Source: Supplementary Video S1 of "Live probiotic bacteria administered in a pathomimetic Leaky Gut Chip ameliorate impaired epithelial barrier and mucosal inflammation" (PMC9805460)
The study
The authors grow human intestinal Caco-2 epithelial cells as three-dimensional, villi-like layers in a microfluidic Gut Chip with flow, cyclic stretching and an oxygen gradient. They treat the epithelium with the pro-inflammatory cytokines TNF-α and IL-1β (100 ng/mL each) for 3 days, stop the treatment, add live probiotic bacteria to the upper (luminal) channel, and test what the bacteria do to the epithelium.

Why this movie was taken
It is a live view of the co-culture with one probiotic, Lactobacillus rhamnosus GG (LGG), on day 3 of co-culture on cytokine-treated epithelium, at the apical epithelial surface. The bacteria were inoculated at about 10^7 CFU/mL. Single-panel greyscale differential interference contrast (DIC) imaging, 25× water-immersion objective; no fluorescent marker, so grey levels show optical relief only. Methods give live recording at 20 frames per second; the file has 137 frames. No clock or scale bar is visible in the frames supplied.

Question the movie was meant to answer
What do the bacteria look like beside the epithelium on day 3, how are they distributed, and do they or the epithelial cells move or change during the recording?

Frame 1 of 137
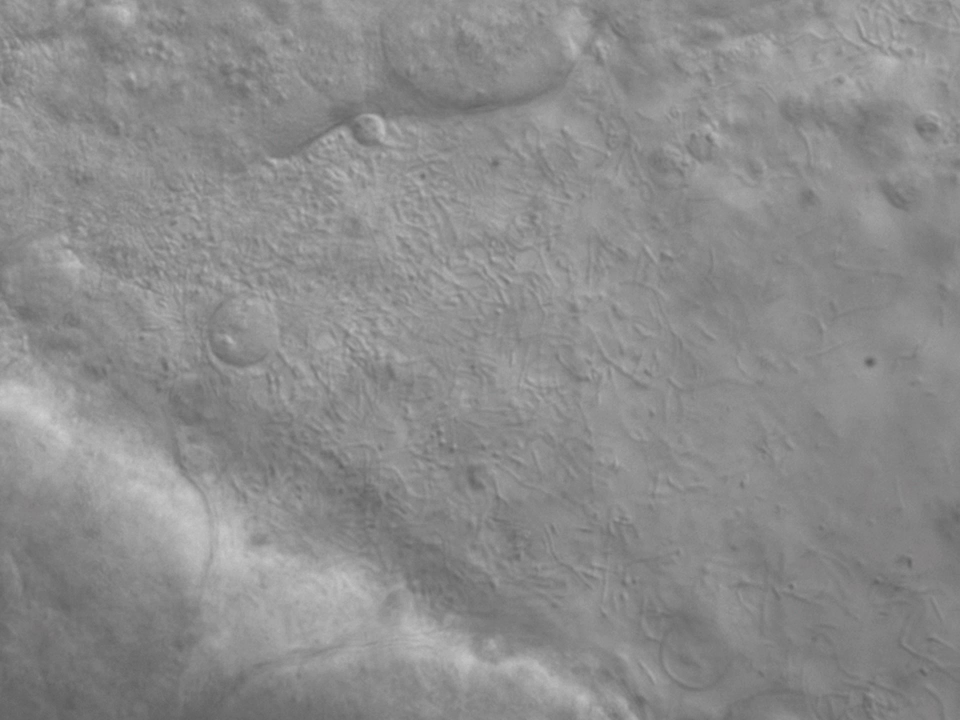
Two living partners share this lumen: a human Caco-2 epithelium folded into villus-like mounds, and live *Lactobacillus rhamnosus* GG (LGG). Such an epithelium normally seals its lumen with tight junctions and an apical brush border, while flow carries away loose cells and bacteria. TNF-α and IL-1β are known to loosen those junctions through NF-κB and myosin light-chain kinase, so the experiment asks how a probiotic lives beside a previously inflamed surface. LGG has no flagella; it grows as rods that often stay joined in chains after division, and in other work its SpaCBA pili bind mucus and epithelium (PMC8244301).

By day 3 LGG has built a large population here. Slender rods and longer, bent filaments, probably chains, crowd the space between the epithelial mounds in many orientations, and thin out farther into the lumen; a second, looser tangle of filaments lies beyond the far end of the upper mound. That patchiness suggests growth or retention in sheltered places, though part of it may reflect the shallow DIC focal plane. The epithelium persists as broad, smooth-edged mounds, with no gross breakdown at the visible margins. Rounded bodies beside it are probably shed cells or membrane blebs. DIC cannot report junction integrity, viability or firm adhesion, and a single frame cannot show motion.

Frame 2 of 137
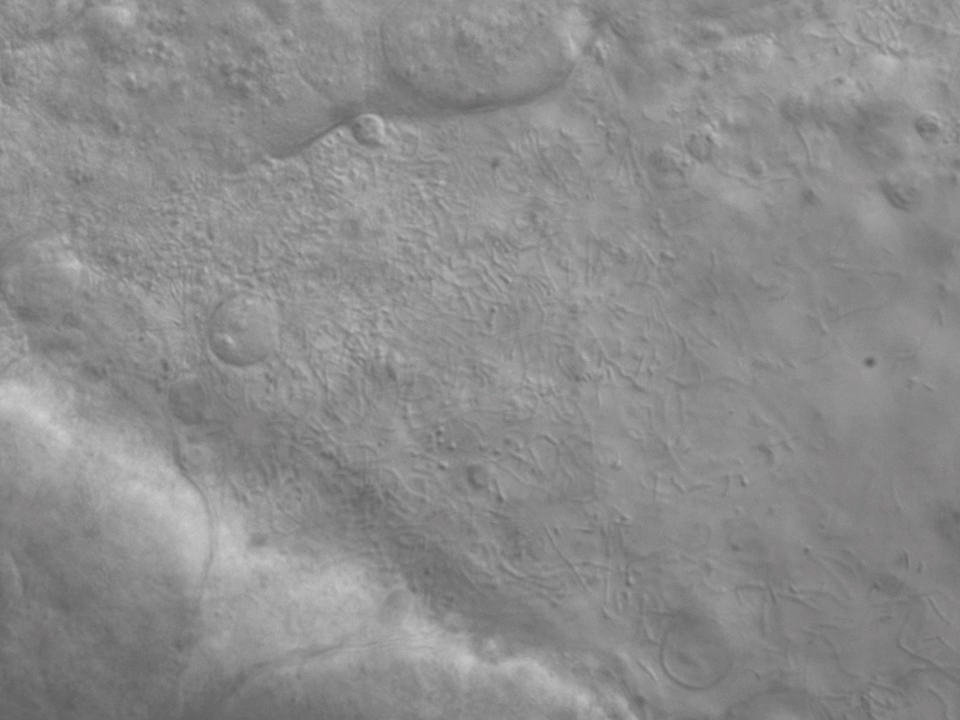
LGG cells are loosely suspended in the lumen rather than fixed as a rigid mat: between these frames many rods and chains shift, turn, or enter and leave the focal plane, both in the crowded recess and in the sparser lumen. The mound edges and the large rounded bodies stay in place, so stage drift or a general focus change cannot explain the rearrangement. Some longer or bent chains keep roughly the same place and shape, perhaps because neighbours, mucus or the surface hold them.

With no flagella, LGG is probably moved by thermal jostling and small fluid currents; the shifts show no clear shared direction, which argues against a uniform sweep. At 20 frames per second this step would be only 50 ms, short for Brownian turning of micrometre-long rods, so the file may skip recorded frames, and I would not calculate speeds. The epithelium shows no visible contraction, blebbing or shedding over this step.

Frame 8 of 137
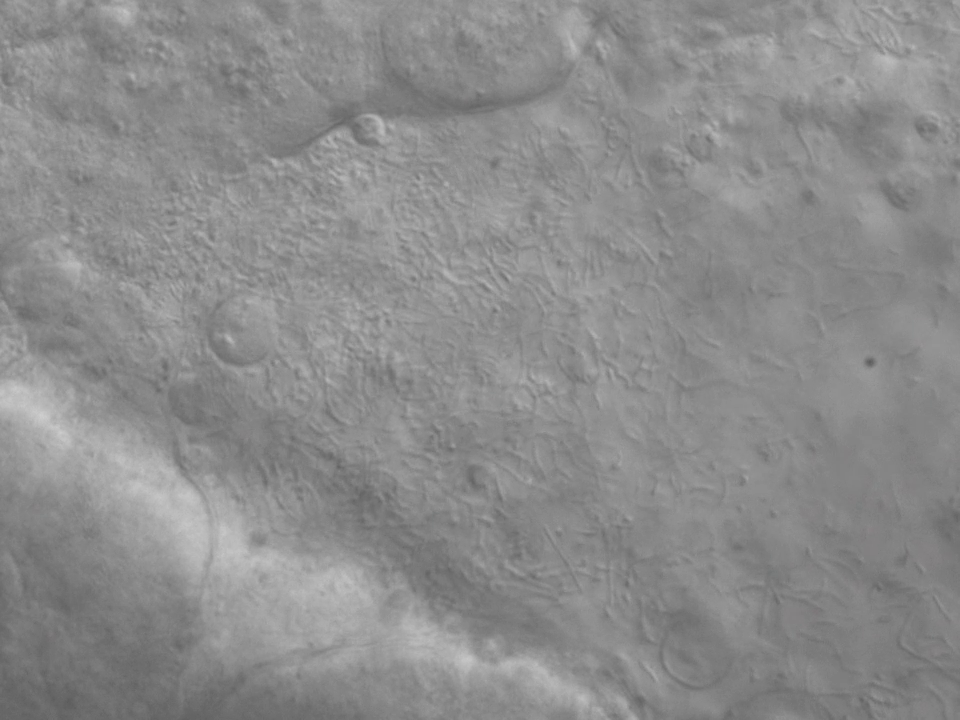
The LGG population keeps jostling in place rather than streaming past the epithelium. In the crowded recess, individual rods shift, tilt and go in or out of focus, while several bent chains and tangles there remain recognisable throughout, as does a V-shaped pair of filaments nearer the lower mound. This makes "loosely suspended" too general for the earlier note: some LGG are mobile, but many are confined to small excursions.

Crowding and chain length probably account for this, since a long chain among neighbours turns less freely than a single rod; mucus or pilus attachment could add to it, but DIC cannot separate these. Rods show no shared drift, even in the open lumen, so any flow here must be weak or paused. Dense patches therefore persist while their members rearrange.

The epithelial margins and adjacent rounded bodies stay put, as expected over what is nominally 0.3 s, too short to judge slower cell responses or bacterial growth.

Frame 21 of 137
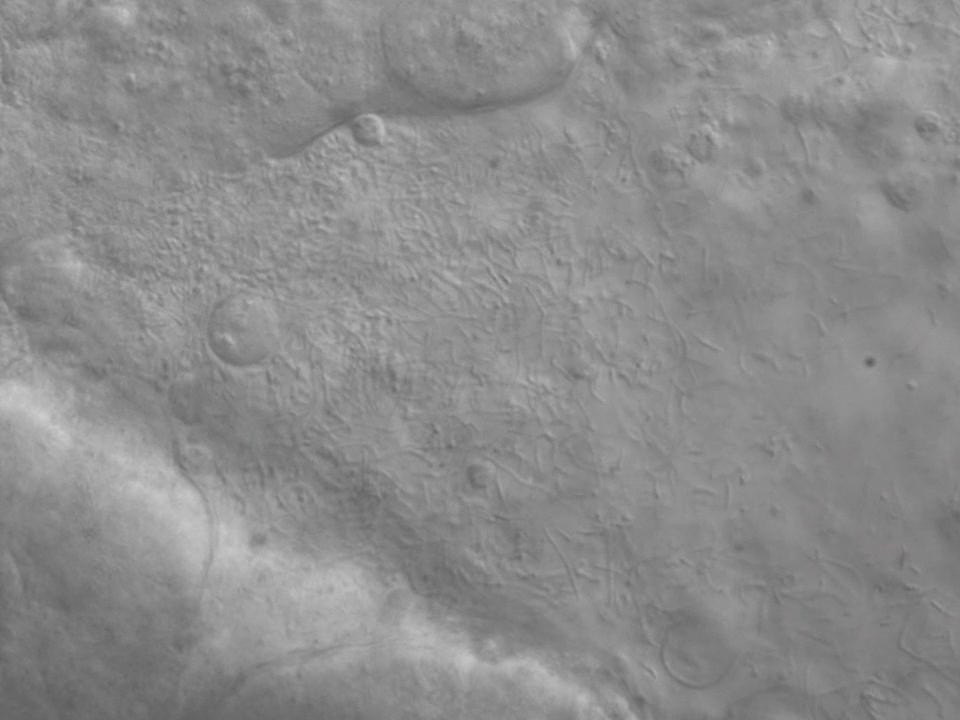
LGG keeps reshuffling locally without dispersing: the crowded population between the mounds holds its outline while its members change. Single rods turn over most, and in the open lumen few keep their earlier position and angle. Some long filaments last much better, including the V-shaped pair by the lower mound and a long curved chain at the edge of the crowd. This supports the idea that chain length and neighbours restrict movement, although mucus or pili could also tether them.

A cluster of short rods beside the lower mound becomes much less distinct while the epithelial edge stays sharp. Those rods probably tilted or moved out of the focal plane, so being near the epithelium does not mean being firmly attached. The changes are gradual and have no shared direction, as expected for passive jostling rather than flow or swimming.

The mounds and larger rounded bodies keep their positions, with no visible shedding or retraction, so the bacterial movement is not being driven by a moving epithelium.

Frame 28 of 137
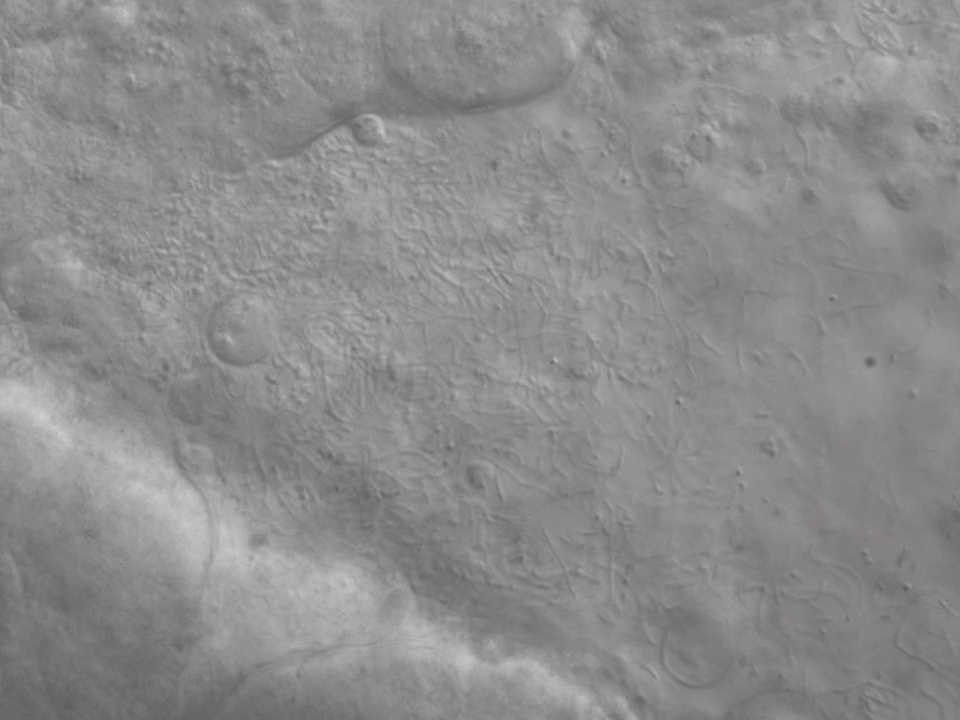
The LGG population keeps its crowded recess and sparse outer lumen while its members change depth and angle. In the open lumen, several short rods give way to compact bright dots, which are probably rods turned nearly end-on to the view. Beside the large rounded body, roughly parallel long filaments become clearer, suggesting that crowded chains pack side by side in places. The long curved chain at the edge of the crowd and parts of the V-shaped pair remain, again showing that long chains are the more confined members.

Just outside the crowd, several rods now point outward like spokes from one fixed dark spot. They may be touching a fragment of debris or mucus by their ends, perhaps through pili, or they may simply overlap there by chance.

Part of the upper mound's margin and a small bulge on the lower mound look clearer, but other fixed edges are no sharper, so this is a local change, perhaps from rods shifting beside them, and not new membrane growth or blebbing. The larger rounded bodies stay in place, and the bacteria still show no common drift, so passive jostling remains the simplest explanation.

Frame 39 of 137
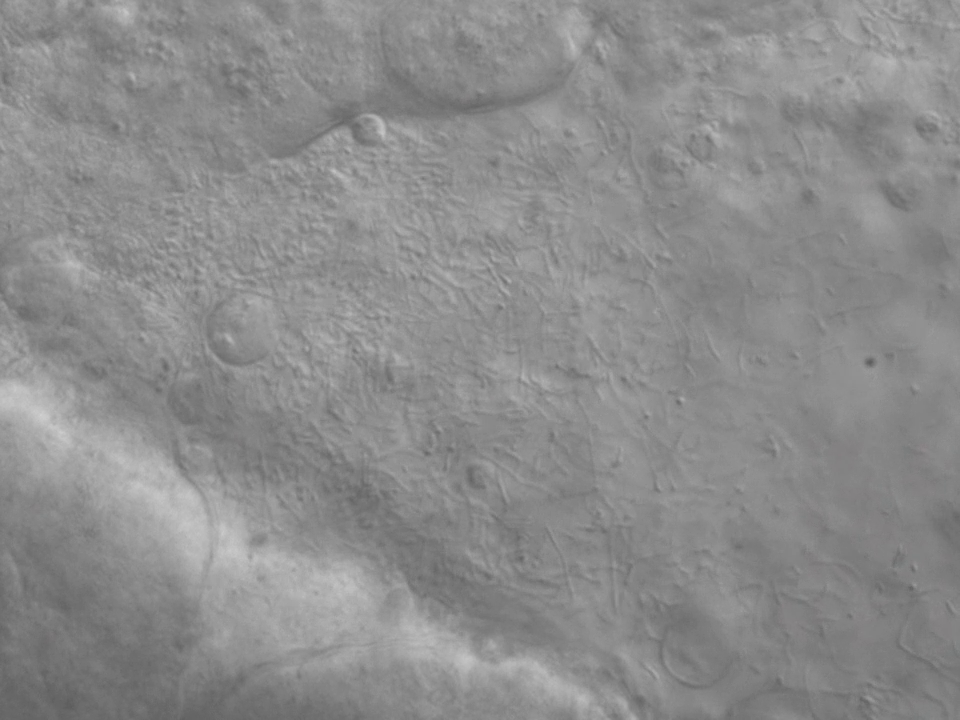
Crowding in the recess seems to give LGG short-lived local order: neighbouring rods line up, hold for a while, then drift apart. In the middle of the crowd, a group of roughly parallel rods stays recognisable throughout while its members shift and tilt. The aligned filaments next to the large rounded body, in contrast, gradually lose definition, so the side-by-side packing I described there is probably a passing arrangement, or one that left the focal plane, rather than a stable bundle. The spoke-like group outside the crowd also loses its symmetry, so most of those rods were not held in place by the spot they surrounded.

Long chains keep their places better. The V-shaped pair by the lower mound persists, and the long curved chain at the edge of the crowd can still be followed along its length while its shape shifts slightly. In the open lumen, several end-on dots disappear or change, consistent with free rods continuing to turn.

The upper mound's margin and the rounded bodies stay put, and the epithelium shows no visible response.

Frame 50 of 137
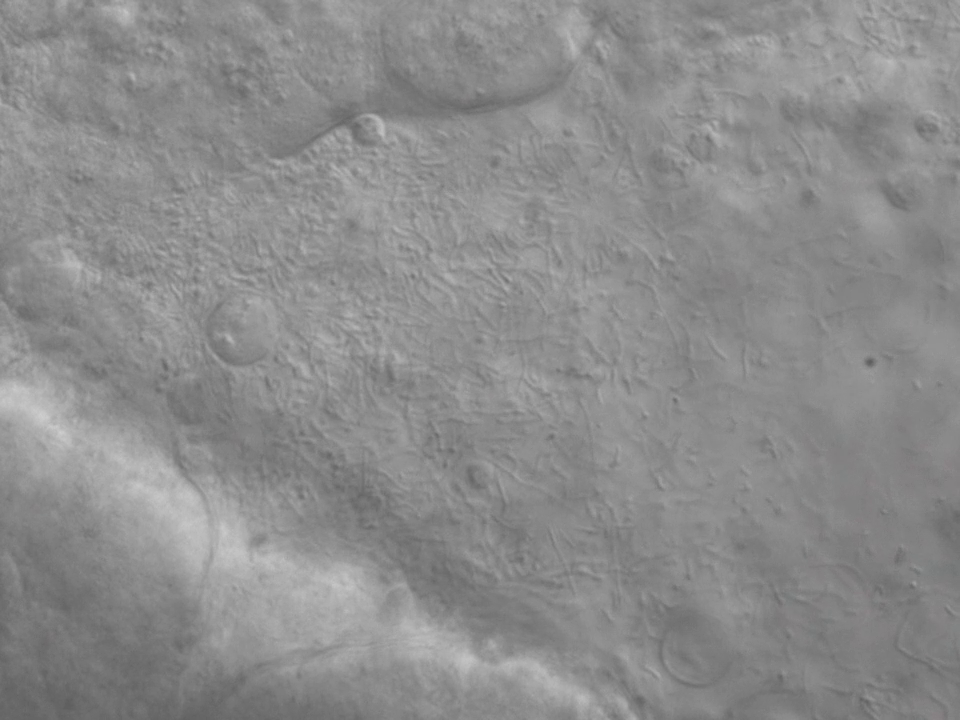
LGG continues to rearrange within a crowd that itself stays put. The long curved chain at the crowd's edge remains in about the same place and is traceable throughout, changing shape only slightly, as expected of a long, flexible chain that thermal motion bends but moves little. The V-shaped pair also persists, although neighbouring rods now overlap it, as expected if rods jostle around longer, slower chains.

A slender rod beside the small rounded body at the crowd's lower side holds nearly the same position and angle throughout, while its neighbours shift. It could be adhering, perhaps through pili or mucus, or simply be wedged in; DIC cannot tell which. In the open lumen, short rods and end-on dots change again with no common direction, so passive motion still fits best.

The epithelial margins and rounded bodies do not visibly move, shed or bleb.

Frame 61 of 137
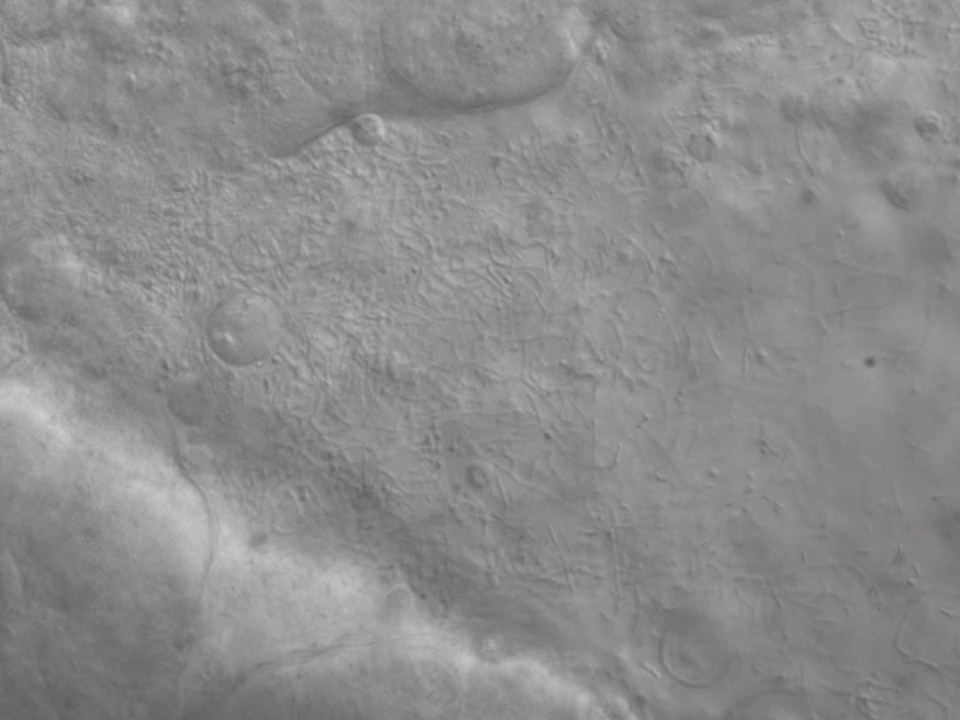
LGG keeps exchanging positions inside a stable crowd, and rods there are now turning in depth as well as in the plane. Beside the small rounded body at the crowd's lower side, a cluster of compact dots sharpens midway and stays distinct. These are probably neighbouring rods tilted nearly end-on, as seen earlier in the open lumen, so crowding slows rotation without preventing it.

The long chains stay confined while flexing. The V-shaped pair by the lower mound and the curved chain at the crowd's edge both keep their places, and a hooked filament on the lumen-facing side, past the small rounded body, becomes easier to trace around its bend, probably as a flexible chain turns more of its length into focus. The slender rod beside the small rounded body still keeps its place, but another filament now lies alongside it, so wedging among neighbours remains as plausible as adhesion.

LGG shows no common drift, and the epithelial margins and rounded bodies stay put, so passive jostling still explains the movement.

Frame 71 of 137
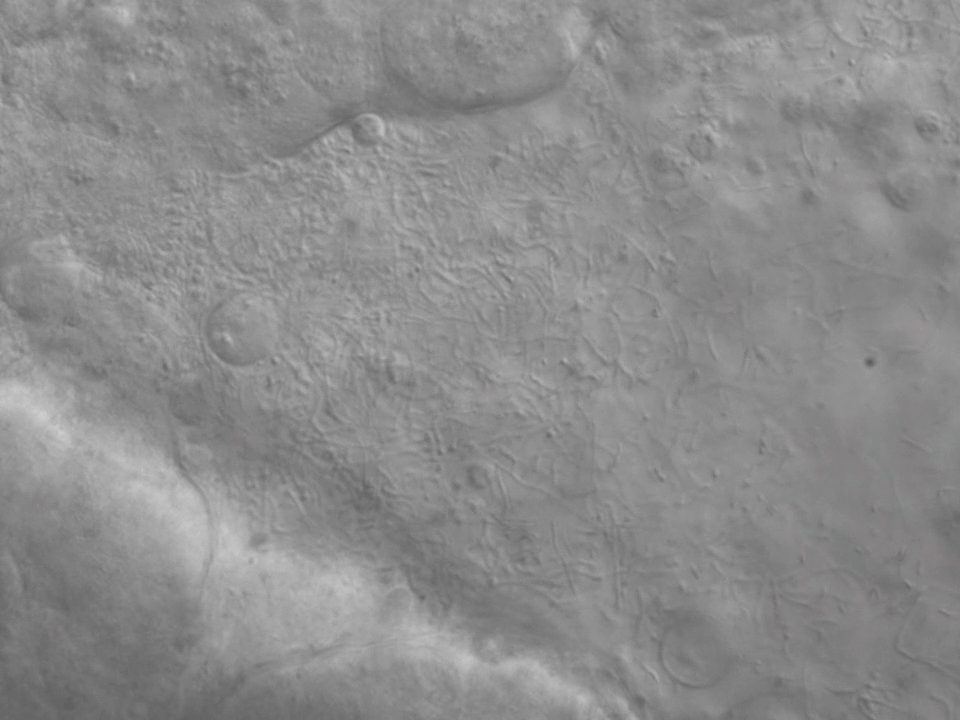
LGG's long chains flex and tilt while keeping roughly their places, as single rods continue to turn over around them. The V-shaped pair by the lower mound, the curved chain at the crowd's edge and the hooked filament past the small rounded body all persist with small changes of shape. In the open lumen toward the lower mound, two chains behave differently: one goes from a smooth curve to a more angular bend as its free end swings, while another, farther out, keeps the same sharp kink throughout. Chains of rods probably bend at the junctions between cells, though DIC does not resolve the septa; the fixed kink may be a stiff joint or a chain held by something unseen.

Beside the small rounded body, the dot cluster persists but some members now look like short rods side by side, as expected if they tilted back toward the view. Roughly parallel filaments also reappear next to the large rounded body, so local alignment can recur.

The mound margins stay where they were, and the epithelium shows no shedding, blebbing or retraction.

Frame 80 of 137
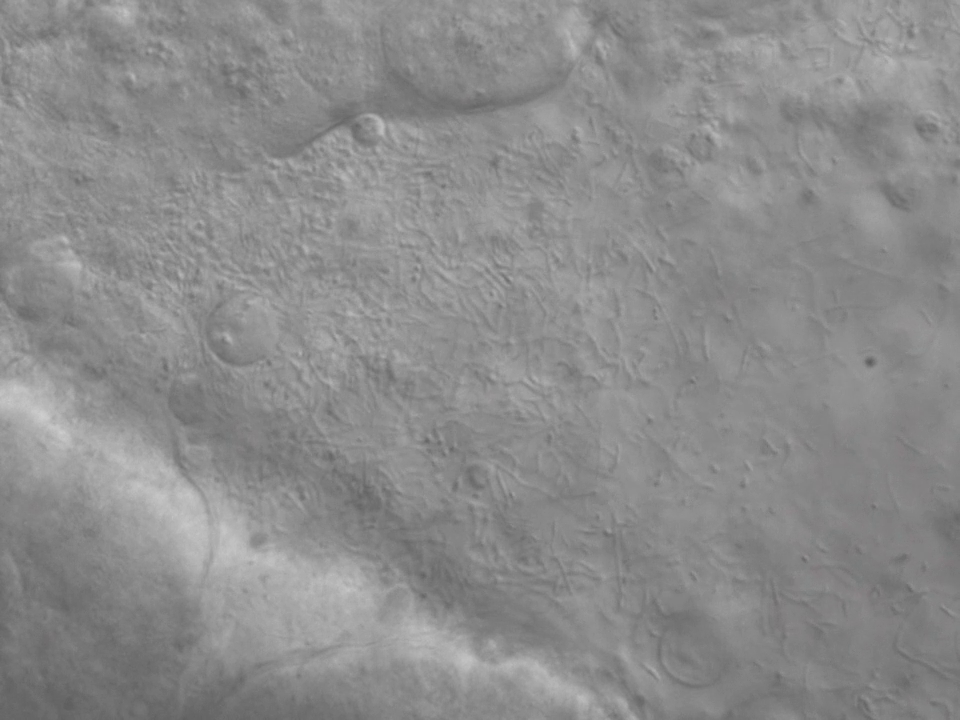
Neighbouring LGG rods stay packed long enough to hold local order even as each one shifts. In the middle of the crowd, a small set of short parallel rods sharpens over this interval and stays aligned, and beside the small rounded body the slender rod now has a clear, nearly parallel partner. That persistent pairing fits steric packing, although chains that stayed close after division or a shared pilus or mucus contact could look the same.

Long chains keep flexing in place: the one in the open lumen whose free end swings relaxes from its angular bend to a smoother curve, so that bend was reversible rather than a break, while its kinked neighbour farther out does not straighten. The V-shaped pair and the curved chain at the crowd's edge persist.

The mound margins stay put. The epithelium shows no shedding or retraction, and LGG no common drift.

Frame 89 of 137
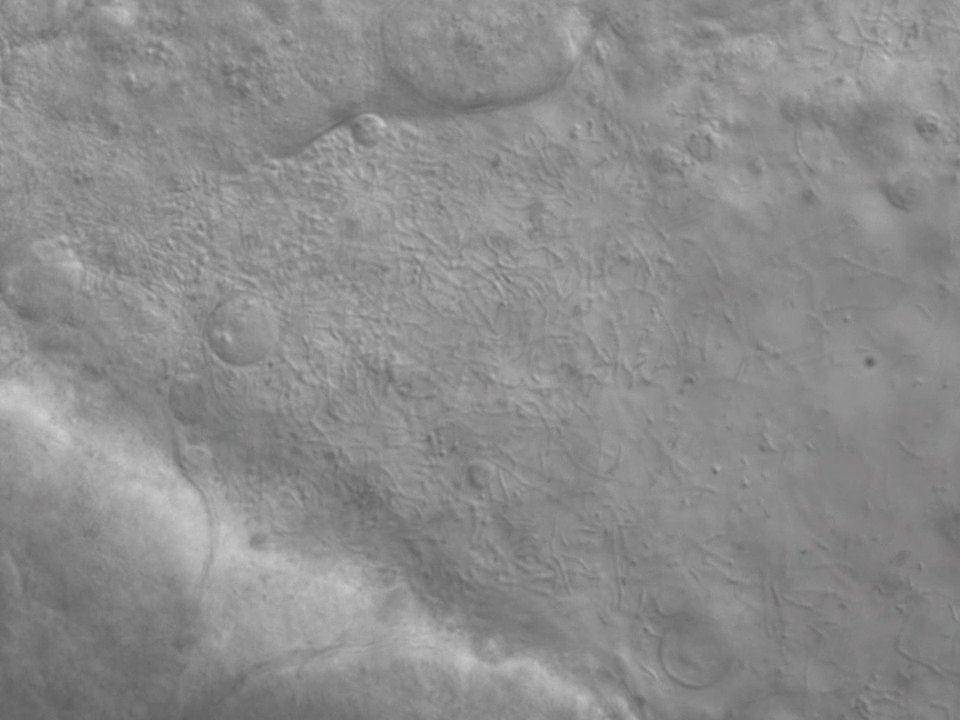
LGG's local order loosens without the crowd coming apart. The short parallel rods in the middle of the crowd remain recognisable throughout, but their spacing and tilt change and the set is less crisp by the end. This fits neighbours that hinder one another's rotation without forming a rigid bundle, though mucus or pilus contacts could still slow them.

At the crowd's lumen-facing edge, past the small rounded body, the hooked chain stays where it was throughout while its bend becomes sharper, so a chain can flex in place for a long time without leaving. The slender rod beside that body and the V-shaped pair by the lower mound keep their places. In the open lumen, several short rods again give way to compact dots, consistent with free turning, with no common drift.

The mound margins stay in place, and the epithelium shows no visible shedding or retraction.

